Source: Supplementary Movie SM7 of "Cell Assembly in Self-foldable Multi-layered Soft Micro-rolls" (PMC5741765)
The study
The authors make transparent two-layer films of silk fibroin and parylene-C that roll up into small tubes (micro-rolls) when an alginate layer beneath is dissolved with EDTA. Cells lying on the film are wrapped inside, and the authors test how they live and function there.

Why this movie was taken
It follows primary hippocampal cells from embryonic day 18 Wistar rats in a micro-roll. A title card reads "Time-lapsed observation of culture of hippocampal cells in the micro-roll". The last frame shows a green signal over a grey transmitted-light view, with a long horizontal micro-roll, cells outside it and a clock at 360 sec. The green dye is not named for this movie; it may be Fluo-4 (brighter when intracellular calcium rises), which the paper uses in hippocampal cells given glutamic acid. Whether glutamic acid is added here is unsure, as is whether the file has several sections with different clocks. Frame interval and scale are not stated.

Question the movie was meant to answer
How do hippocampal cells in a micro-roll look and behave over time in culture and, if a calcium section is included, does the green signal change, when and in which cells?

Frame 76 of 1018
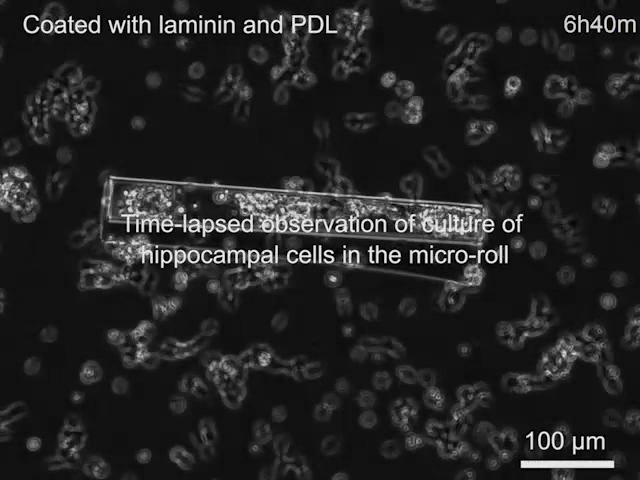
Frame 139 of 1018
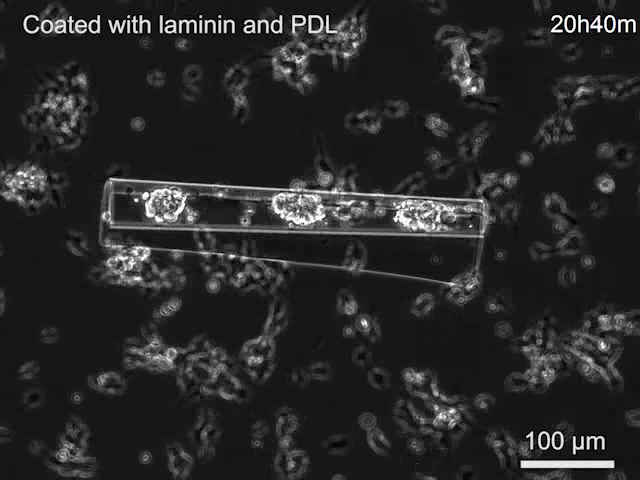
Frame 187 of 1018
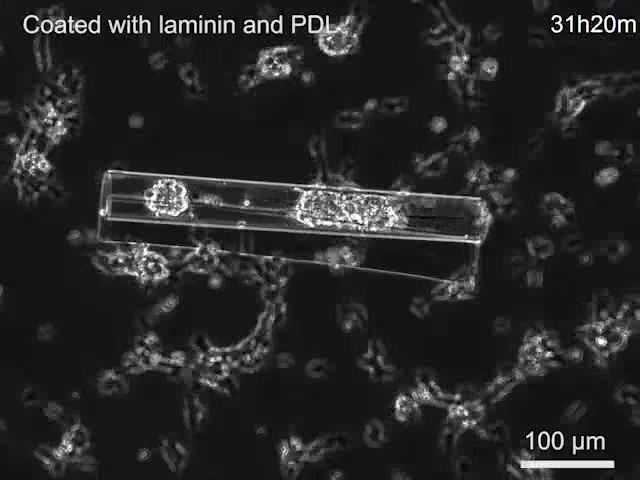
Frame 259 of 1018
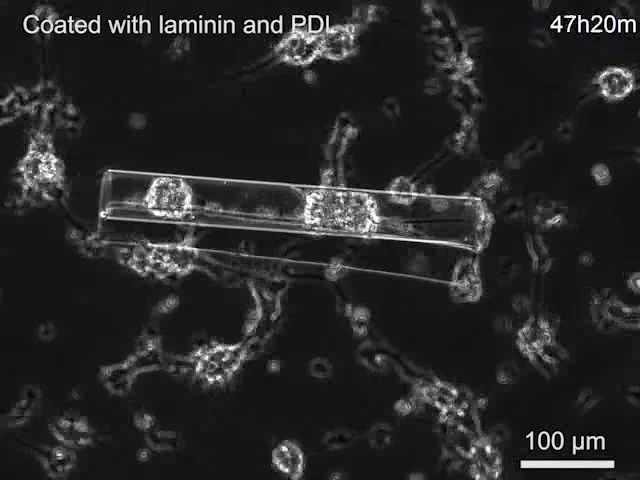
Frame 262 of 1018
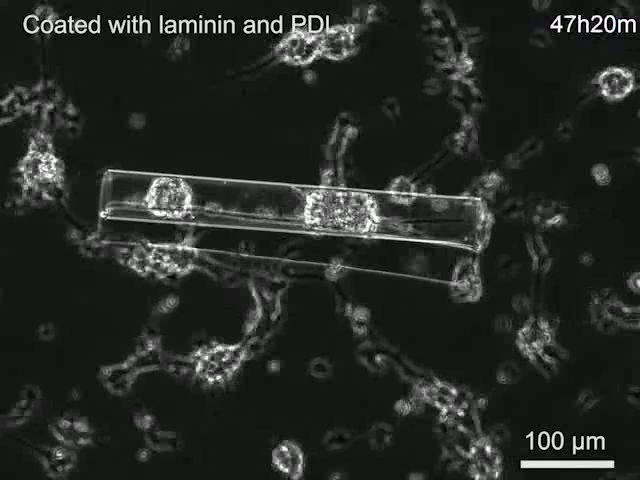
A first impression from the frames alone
Tissue form inside each roll is the reverse of the form outside it. Seen: under the laminin/PDL label, outside cells spread into chains and networks while cells inside ball up into compact aggregates. Under the MPC label, outside cells form isolated rounded clusters while cells inside become a long, spread cord. Known: weak adhesion favours compaction into spheroids, and strong adhesion favours spreading. Inference: the caption coating may act mainly on the dish, while the inner silk wall presents a different effective adhesion. In the laminin roll, neurite tension may also overcome attachment. This goes further than 'coating sets tissue form', because the same label gives opposite outcomes on the two sides of the film.

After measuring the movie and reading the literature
Nerve-cell clumps in tubes: no general reversal
Rat brain cells outside the tubes looked spread on an adhesive dish and rounded on a non-stick dish, and the two filmed tubes did look opposite inside, but two of three tubes on the adhesive dish held long strands rather than separate balls, so the movie does not show that inside form is the reverse of outside form.

The decisive test, replicate rolls at equal loading and age with the inner wall stained or swapped, cannot be run on this material. What follows rests on one time-lapse roll per coating and two further laminin/PDL rolls.

Outside the rolls the first reader was right. Cells on laminin/PDL form branched chains (solidity 0.75-0.77 in 8 of 9 frames) and cells on MPC form rounded clusters (0.92 at 47 h, 0.95 at 176 h). Seeding differed about 2.5-fold in cover, so coating is not isolated as the cause.

Inside, the two filmed rolls do differ. The laminin/PDL roll compacts strongly, with two of three aggregates fusing near 31 h. The MPC roll compacts mildly, passes through patches and a lump, and later fills its length again. I first thought culture age explained the contrast, since fixed-threshold occupancy at 47 h changed order with the threshold. A contrast-independent measure went against that: relative occupancy at 47 h is 0.41 against 0.74. So the pair differs at matched age, and age only adds to the end-state contrast.

The pair does not make a rule. In the same file, 2 of 3 rolls labelled laminin/PDL hold long strands, well above a control strip. They may be older, and fluorescence includes neurites, but the label alone does not give balls inside.

On mechanism, one inference is supported: PDL/ECM or MPC was put on the dish. The other is wrong: the inner wall is ECM-treated parylene and silk faces out. By that general protocol both rolls share an inner wall, so it cannot alone give opposite forms. That step is written for cell lines; for neurons it is assumed. An effect of the dish reaching through the open ends is not excluded.

The paper already reports spheroids first, then neurites and fibres, with spheroid positions random, and dish dependence of long-term behaviour (Fig. 4d-h; Fig. S9). It does not compare inside with outside. Among the opened papers, PMC10534818 links weak adhesion and restriction to neuron clusters and PMC3222678 shows confined hippocampal somata gathering on adhesive islands.

My conclusion, about 60% likely, is that a shared aggregate-then-fibre sequence varies between rolls and that this pairing happens to look reversed. What remains is a mild compaction and late re-extension in 1 of 1 MPC roll, with cell type and cause untested. Other movies cannot test any of this (0 of 3).

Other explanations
1. Inner silk wall has a different adhesion (first reader). Silk is outside and parylene inside, so wrong as worded. A weaker form, that ECM-treated parylene holds neurons less well than PDL/laminin, could explain compaction in the laminin/PDL roll; about 35% as a contributor. It does not explain the MPC cord, whose wall should be the same.
2. Age alone. The cord is fullest at 176 h and the laminin/PDL time-lapse stops at 47 h, but the rolls already differ at 47 h (0.41 vs 0.74). About 10% as the sole cause; a contributor to the end-state contrast.
3. Loading or evenness inside. Both rolls start nearly full, which gives no clear support; cell number not countable. About 40% as a contributor.
4. Dish coating reaches inside, for instance neurites anchored outside through the open ends pulling on cells, or MPC limiting exit. Not excluded, since the two rolls do differ at matched age; against it, 2 of 3 laminin/PDL rolls hold strands. The paper says MPC prevents adhesion 'within the micro-rolls', from HEK rolls. About 20%.
5. Contrast or focus. Fixed-threshold order flips, and in-roll texture is higher in the laminin/PDL section (80th percentile about 16 vs 10). The contrast-independent measures keep the difference, so about 5%.

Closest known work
PMC5741765 (source, opened): nearest. Same rolls; gives spheroid-then-fibre and dish dependence. Not in it: an inside/outside comparison or occupancy over time.
PMC10534818 (opened, passages read): reduced neuron-substrate adhesion makes neurons reaggregate into 3D clusters; density and local restriction also raise aggregation. Same principle, flat printed substrates.
PMC3222678 (opened, passages read): embryonic rat hippocampal somata confined on adhesive islands merge into clusters with neurite fasciculation and tension. Same tendency under confinement, but 2D.
PMC6783273 and PMC4243028 (title and abstract only): clustering of rat cortical cultures; neurons on serum-activated parylene-C.
Left as new: at most the mild compaction and late re-extension in 1 MPC roll.

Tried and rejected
'Age alone explains the inside difference': rejected by the contrast-independent measure. Fixed-threshold occupancy as a matched-age comparison: threshold-dependent. Ordered outward flow in the MPC roll: block correlation gave medians of 0 to 0.3 um/h in most segments with few usable pairs, so no velocity is claimed. The end gap is noisy: stray bright bodies near the end reset it to 7-8 um in three of the windows at 17-47 h. Outside aspect ratio: weaker than solidity (1.9-2.6 vs 1.2-1.8). Label as inner-wall coating: rejected from the supplement. Searches for later micro-roll neuron papers returned only the source.

